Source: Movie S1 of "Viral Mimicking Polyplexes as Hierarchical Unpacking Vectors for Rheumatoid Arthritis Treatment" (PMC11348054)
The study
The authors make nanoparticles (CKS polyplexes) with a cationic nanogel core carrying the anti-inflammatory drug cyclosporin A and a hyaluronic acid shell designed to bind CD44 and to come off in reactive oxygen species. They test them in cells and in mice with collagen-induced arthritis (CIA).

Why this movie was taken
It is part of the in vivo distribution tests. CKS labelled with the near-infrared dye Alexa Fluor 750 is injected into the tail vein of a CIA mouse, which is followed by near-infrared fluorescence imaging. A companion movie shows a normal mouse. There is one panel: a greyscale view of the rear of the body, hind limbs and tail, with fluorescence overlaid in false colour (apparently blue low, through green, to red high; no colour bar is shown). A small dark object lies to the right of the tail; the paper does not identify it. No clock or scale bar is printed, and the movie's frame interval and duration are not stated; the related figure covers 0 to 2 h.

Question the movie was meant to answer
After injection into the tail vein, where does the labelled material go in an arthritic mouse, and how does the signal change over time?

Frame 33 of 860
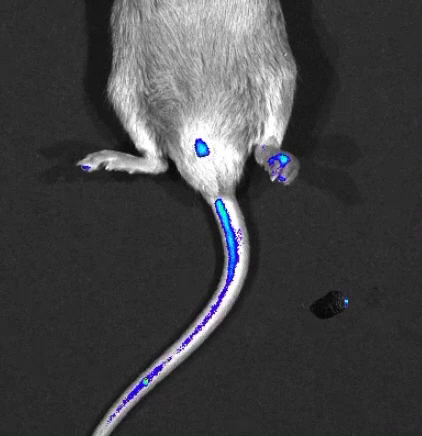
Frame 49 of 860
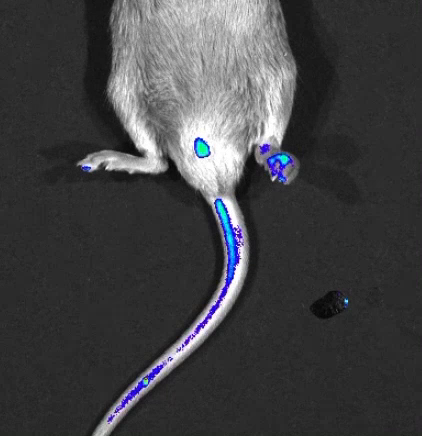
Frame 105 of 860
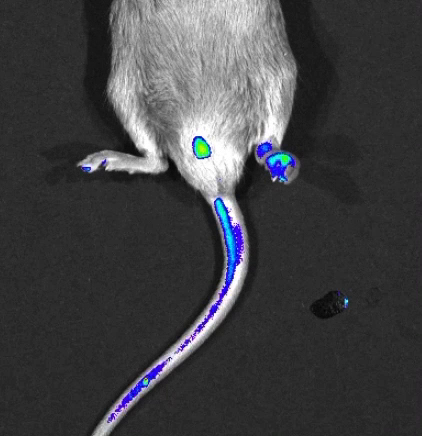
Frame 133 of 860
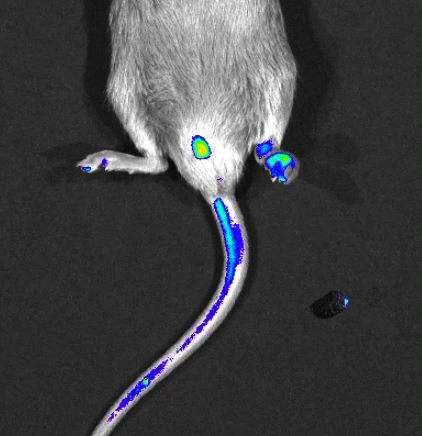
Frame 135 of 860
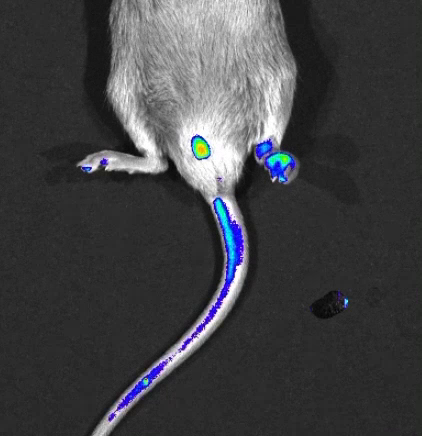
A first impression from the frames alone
The injected tail segment gains and widens instead of draining, starting from a separate flank band. Seen: faint specks appear on the flank, separated from the main tract, by frames 25-49. They become a band (frames 74-135), merge with the tract (about frames 165-273), and then the strong core broadens to the end. The wide labelled segment narrows rather abruptly just past the bend. Established: an intravenous bolus should leave the injected vein and its signal should fall. Inference: slow leakage around the vein, particles held on the wall, or a second vessel and tail skin filling from blood. The band starts apart from the tract, so simple outward diffusion from the tract is not the only reading. Loss of dye self-quenching as particles loosen could raise signal without any new dye arriving. The notes say the normal mouse's tail also brightens, so this is probably not specific to arthritis.

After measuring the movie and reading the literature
Arthritic mouse's tail brightens, perhaps partly instrument drift
In one arthritic mouse the tail does brighten and widen after injection, but its bright streak was there before dye clearly showed in the paws and, at the tail base, rises no more than a loose dark object beside the mouse, so only the slow filling of the tail's side exceeds that one rough reference, for a cause not tested.

What could not be tested comes first: there is one arthritic and one normal mouse, no raw radiance, no fixed standard and no injection at another site. The changes below are seen; their causes are inferred.

After a dye-labelled particle enters a tail vein, the vein should flash and clear. The first reader saw the tail of an arthritic mouse brighten and widen instead, starting with a band on its outer side.

The growth is there. Coloured area in the proximal tail more than doubles and the width at the bend goes from about 10 to 24 pixels. The band is less separate than described: in the first image it has fewer pixels than the gap (2 v 6), and later only slightly more. In 3 of 4 stretches the gain is larger beside the tract than on it; in the fourth it centres near the tract.

Three checks change the story. First, the tract is present before paws and rump clearly show dye, and its peak hardly changes when they do; the paper's 0 min panel shows it too. So it is not shown to be the injected bolus, and the expectation that it should drain loses its footing. Dye already in the vein is not excluded: the paw box has ten faint pixels just before. Second, in that same step the tract jumps by about a quarter of the tail's width while the outline stays put, so a roll or misregistration coincides with the band's first appearance. Third, a loose dark object off the mouse rises 23 %. The tail-base tract and the distal dot rise no more than that; the bend rises 18 % and the flank 26 % beyond it. In the normal mouse the tail's 9 % rise matches a single off-animal speck, and there is no flank band (0 of 1).

Evidence against drift also exists: the object does not jitter with the tail, its identity is unknown, and the right paw fades while it brightens.

What remains is a slow gain in the side of one tail. Arrival from the circulation fits about even odds; a leak at injection, common in rats (PMC4635168), is the main rival, and the normal mouse's lack of a band favours something local. Dequenching cannot be tested.

One lead: collagen arthritis is often induced at the tail base, and Fig 6a draws a syringe at the rump or tail end, so the band could be an inflamed immunization site. No site is stated.

The paper shows the brightening in Fig 5a but does not discuss or measure it. Late rises in this movie would be safer judged against an off-animal standard.

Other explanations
For the flank gain. Leak around the injected vein (about 0.25): PMC4635168 reports it in >50 % of rat tail injections. FOR: local, and absent in the other mouse. AGAINST: a depot should be bright at once, while the flank starts near threshold and climbs; injection site not stated. Pure artefact, i.e. uneven drift, threshold crossing and the tail roll (about 0.2). FOR: onset coincides with the roll, object drifts. AGAINST: flank exceeds the object. Second lateral vein filling from blood: a version of circulating arrival, perhaps 0.1 of its 0.5; fits position and onset, but a blood pool should plateau. Outward diffusion (about 0.03): opposed by the plateau in 3 of 4 bands, allowed by rows 290-320. Dequenching (about 0.02 as main cause): label is on the PK-BPY core (caption of Fig S9); the tract gaining least speaks against it; untestable here. Particles held on the vein wall: not needed, since the tract did not change as dye reached the paws; not excluded if dye was already there in frame 1.

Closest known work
Nearest: PMC4635168 (opened), tail extravasation in >50 % of rat tail-vein PET injections, up to 20 % of dose. Same: tracer left in the tail. Differs: PET, small tracer, no side band followed in time. PMC10075996 (opened): chow-fed mouse skin and faeces autofluoresce in NIR, strongly reduced at 760 nm, which weakens autofluorescence as the sole source here; no tail, no drift. PMC4396543 (opened): DBA/1 CIA mice immunized at the tail base, NIR dye diffuse then in joints; scan stopped at the tail base. PMC6778085 (opened): NIR nanoparticles in CIA paws on IVIS; no tail in passages read. PMC1526647 (opened): folate tracer in base-of-tail arthritis; no tail uptake in passages read. PMC11462255 and PMC6521243 (abstract openings only). Left as new: only the slow side-of-tail gain in one CIA mouse, and the measured rise of an off-animal object in this movie.

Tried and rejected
Outline movement as the cause of widening: edges move 1-3 px, rejected. Lamp flicker: object and tail do not correlate image to image, so if drift is real it is slow; this also counts against a shared instrumental cause. Curve matching of flank to left paw: not discriminating. Clock from Fig 5a: panels can be ordered by eye only, so no rates in minutes. Off-animal specks as further standards: 0 usable in the main movie, 1 in the normal movie.

